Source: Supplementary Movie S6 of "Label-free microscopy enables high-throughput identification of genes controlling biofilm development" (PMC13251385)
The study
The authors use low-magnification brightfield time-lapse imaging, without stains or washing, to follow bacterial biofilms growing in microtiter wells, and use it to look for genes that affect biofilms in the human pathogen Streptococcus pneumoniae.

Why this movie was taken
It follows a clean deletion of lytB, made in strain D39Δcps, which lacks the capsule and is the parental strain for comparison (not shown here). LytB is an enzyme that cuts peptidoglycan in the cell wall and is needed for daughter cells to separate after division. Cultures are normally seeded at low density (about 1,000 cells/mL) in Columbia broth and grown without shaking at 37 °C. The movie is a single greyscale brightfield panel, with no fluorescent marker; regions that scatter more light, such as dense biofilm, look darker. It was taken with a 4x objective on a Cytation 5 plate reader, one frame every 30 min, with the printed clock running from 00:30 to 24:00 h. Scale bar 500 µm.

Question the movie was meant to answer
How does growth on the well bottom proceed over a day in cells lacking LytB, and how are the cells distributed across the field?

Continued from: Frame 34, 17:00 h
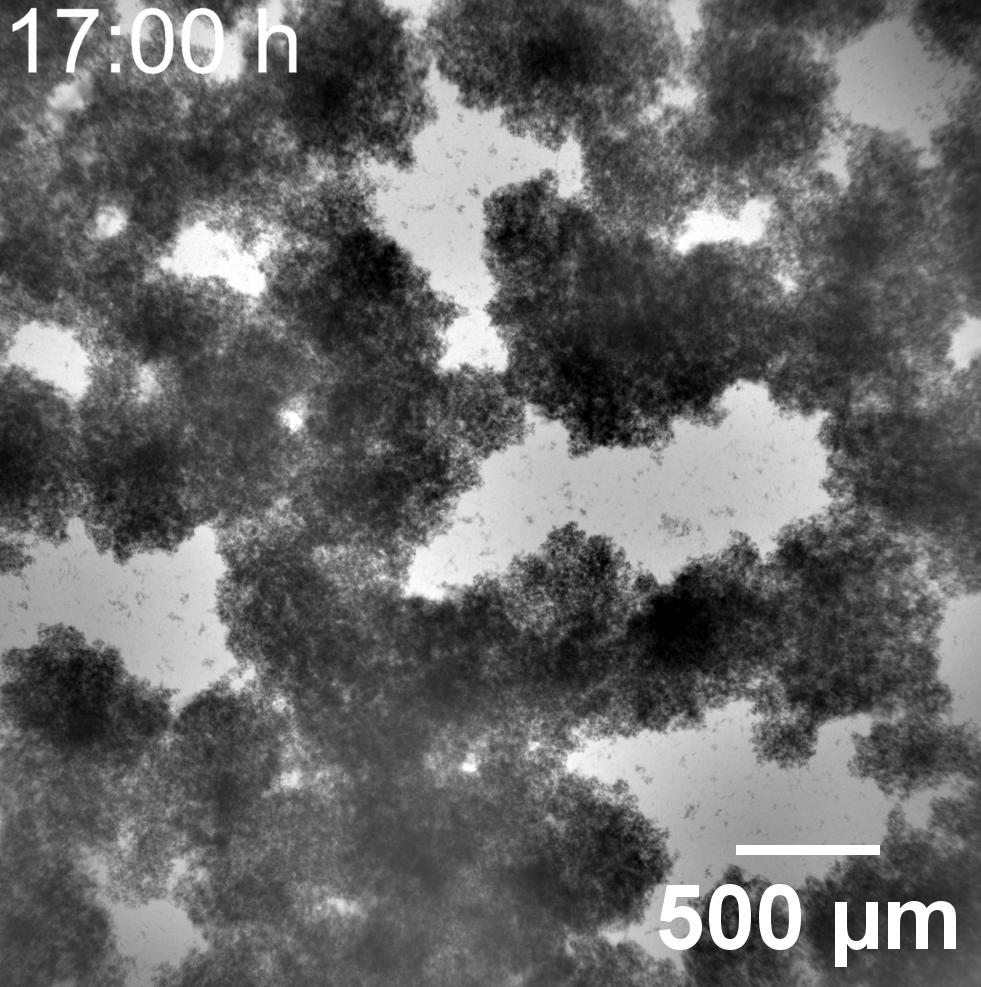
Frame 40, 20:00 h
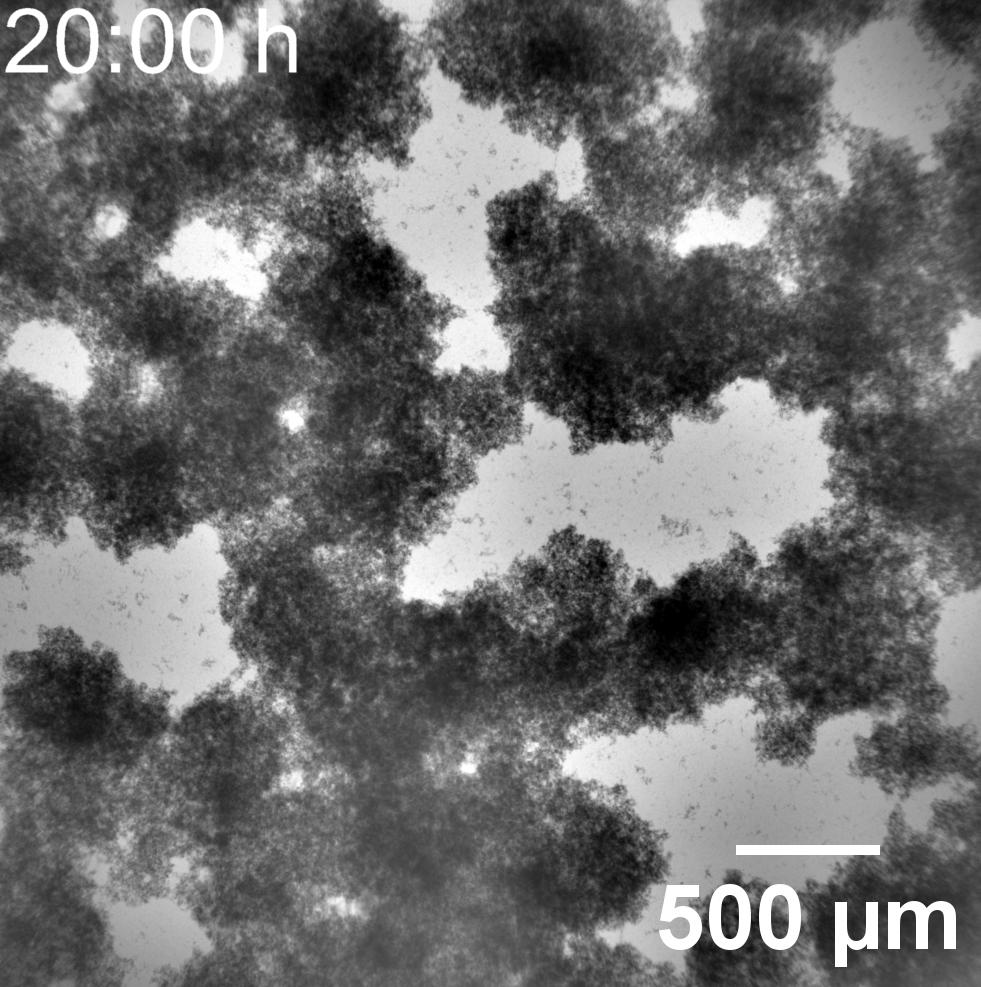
The *lytB* biofilm is still in stationary phase and still contracting, with no sign of regrowth. Margins around the central, left-hand and lower lanes draw back by about 10-13 µm in three hours, no slower than in either of the two preceding intervals, so compaction has not yet neared its limit. Opposite banks move apart while the wispy tangle and most specks between them stay put, and individual marginal lobes keep their shape. Cells near the edges shift inward by about 6 µm and those deeper by 2-4 µm, so the tangle pulls in as a coherent body rather than crumbling, as expected if uncut chains, entanglement or surface adhesion hold it together.

Contraction alone should make the biofilm denser, yet covered areas become slightly more transparent, the mesh between chains opens, and small pockets widen inside the fused masses. Some material may therefore be lost through limited autolysis or shedding, although bundling of chains can also let more light through. Dense cores stay dark and fragments do not obviously accumulate in the lanes, so neither mass lysis nor dispersal is evident. The open ground remains uncolonised after many hours, which fits a well-wide halt to growth, although brightfield cannot tell resting cells from dead ones.

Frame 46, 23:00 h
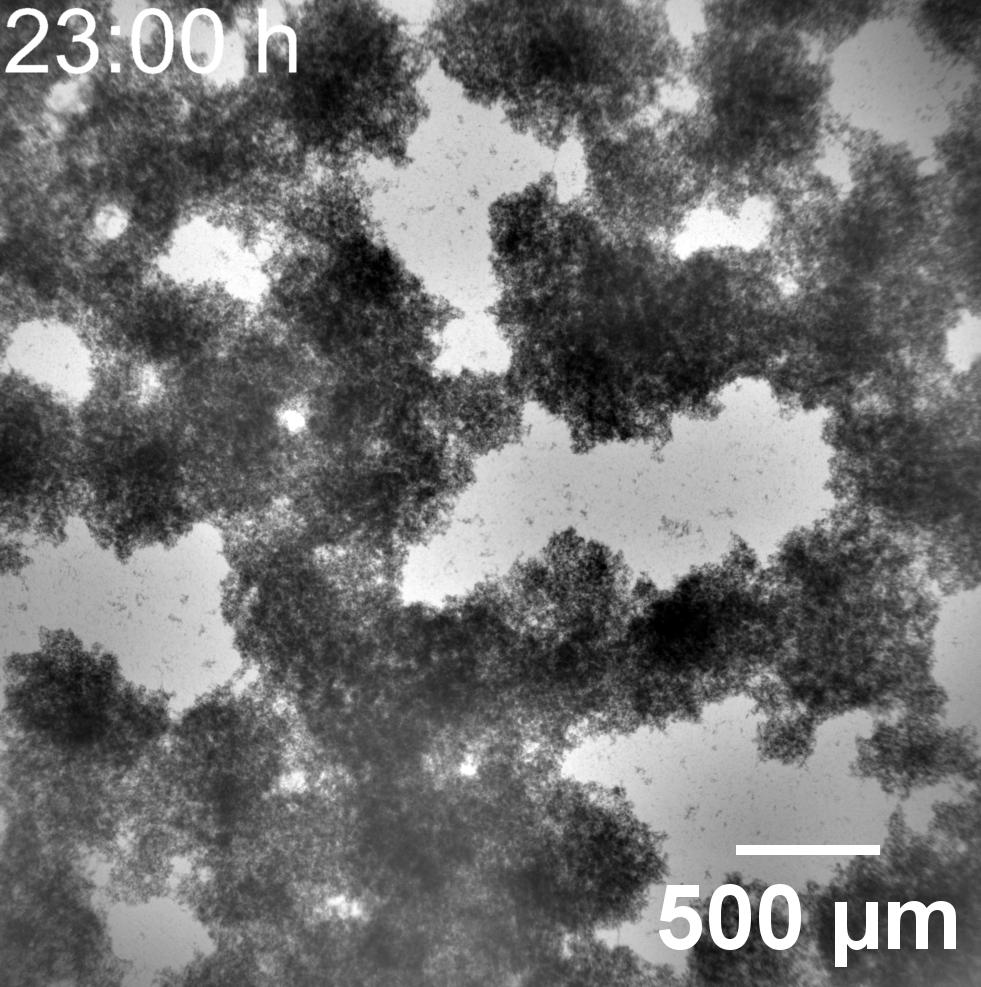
The *lytB* biofilm stays in stationary phase, and its contraction is now slowing. Margins around the central, left-hand and lower lanes draw back by about 5-8 µm in three hours, roughly 60% of the earlier pace, and cells near the edges shift inward by about 4 µm instead of 6, while the wispy tangle and most specks on the bare bottom keep their places. This fits a late stage of compaction in tangles that are no longer dividing, with entanglement, uncut poles or surface adhesion probably resisting further packing.

Covered areas lighten a little further, but dense cores stay dark, fused contacts hold, and the lanes gain no new colonies. Within the time filmed, these cells therefore show no mass lysis or visible dispersal, though low-level autolysis or death inside intact chains would fit the slow lightening.

Biomass remains uneven, with thick, fused colonies separated by nearly bare lanes, as expected if daughters stay with their founders. Without the parental strain here, this movie cannot show how much of that pattern comes from losing LytB rather than from sparse seeding or capsule-free adhesion.

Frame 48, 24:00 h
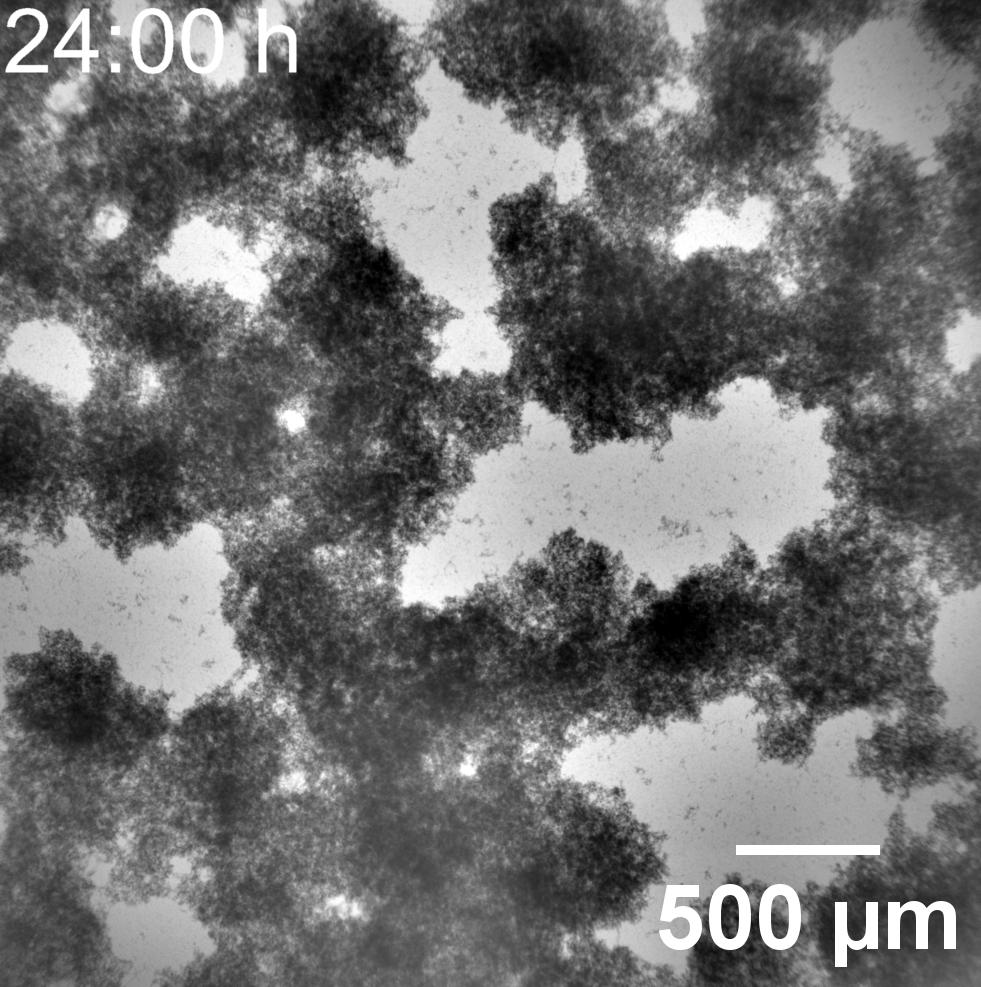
The *lytB* biofilm ends the day nearly at rest: fused contacts and the wispy tangle in the central lane do not visibly change between 23:00 and 24:00 h, while cells along the margins still creep inward by barely 1 µm and the open lanes widen by about 1%. The drawing-in has therefore almost ended rather than clearly stopped, which fits tangles that have packed about as far as their linked or adhering cells allow. Dense cores stay dark and the lanes gain no colonies, so neither mass lysis nor renewed growth appears within 24 h, although viability remains unknown.

Over the day, scattered founders expanded in place, fused, slowed after about 08:00 h and stopped spreading by about 10:30 h, probably when acid or spent sugar halted division across the well; the resting tangles then contracted, and margins withdrew by some 30-40 µm. The final pattern of thick patches and nearly bare lanes thus largely records where founders landed. Retention of uncut daughters is a plausible cause, but single chains are unresolved and the parental strain is needed to attribute it to LytB.

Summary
*S. pneumoniae* lacking LytB cannot make the last cut between daughter poles, so in other work its cells stay linked in chains [PMC4633669]. Here the well bottom is nearly bare at 00:30 h. Wispy founders appear from about 01:00 h and become separate ragged tangles by 03:30 h. Each then expands where it settled, widening about 1.3-fold every half hour until 07:00 h, which fits division throughout the tangle, while a few late arrivals add smaller colonies. Neighbours meet and fuse between 06:00 and 08:30 h, leaving biomass over most of the field. Outward growth slows after 08:00 h and ends by about 10:30 h, even at margins with open ground ahead, probably because acid or spent sugar halts division across the well. From about 12:00 h the margins retreat everywhere, by some 30-40 µm in all, raised lobes fade and covered areas lighten slightly, as though resting tangles contract. This slows after 20:00 h and has almost ended by 24:00 h; no mass lysis, dispersal or regrowth is visible.

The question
The movie clearly shows how growth proceeds. The *lytB* mutant spreads by enlargement of anchored colonies, not by filling in from dispersed cells, as 07:00 h shows with its discrete tangles. These fuse into the network seen at 11:00 h, whose layout persists at 20:00 and 24:00 h. Cells are unevenly distributed: thick, dark, merged patches alternate with nearly bare lanes holding only specks and small wisps, a pattern that largely records where founders landed. Whether this results from losing LytB is answered only partly. In the paper's parental movie (Movie S3), many small clusters fill the ground between larger microcolonies by 08:30 h and no open lanes remain, whereas here lanes stay open all day. Retained daughters would explain that difference, but it rests on one field each, filmed on different instruments, individual chains are unresolved, and seeding density or capsule-free adhesion could contribute.

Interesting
The lone wisp in the central lane, faint at 07:00 h, thickens until about 09:00 h and then stays sparse through 24:00 h although surrounded by open ground, and large colonies stop at nearly the same time. This suggests one well-wide limit to growth (fairly confident). Buffering, extra glucose or fresh medium at 09:00 h, with pH tracking, would test it.

After arrest, opposite lane margins withdraw while specks between them stay fixed, and cells behind the edge shift inward by an amount that falls with depth. The biofilm therefore contracts as a coherent, linked material (fairly confident); the parental movie shows no comparable pulling-in, so linkage through uncut poles may matter (tentative). Because the mass also becomes slightly more transparent, some cells may be lost by autolysis or shedding. Confocal stacks with a viability stain, and a *lytA lytB* double mutant, would separate these.

The larger tangles at 03:30 h seem too big for single-cell founders, so one colony-forming unit may be a whole chain, or chains may clump early (tentative). Mixing differently labelled *lytB* cells, with and without dispersing chains before seeding, would show whether colonies are clonal.

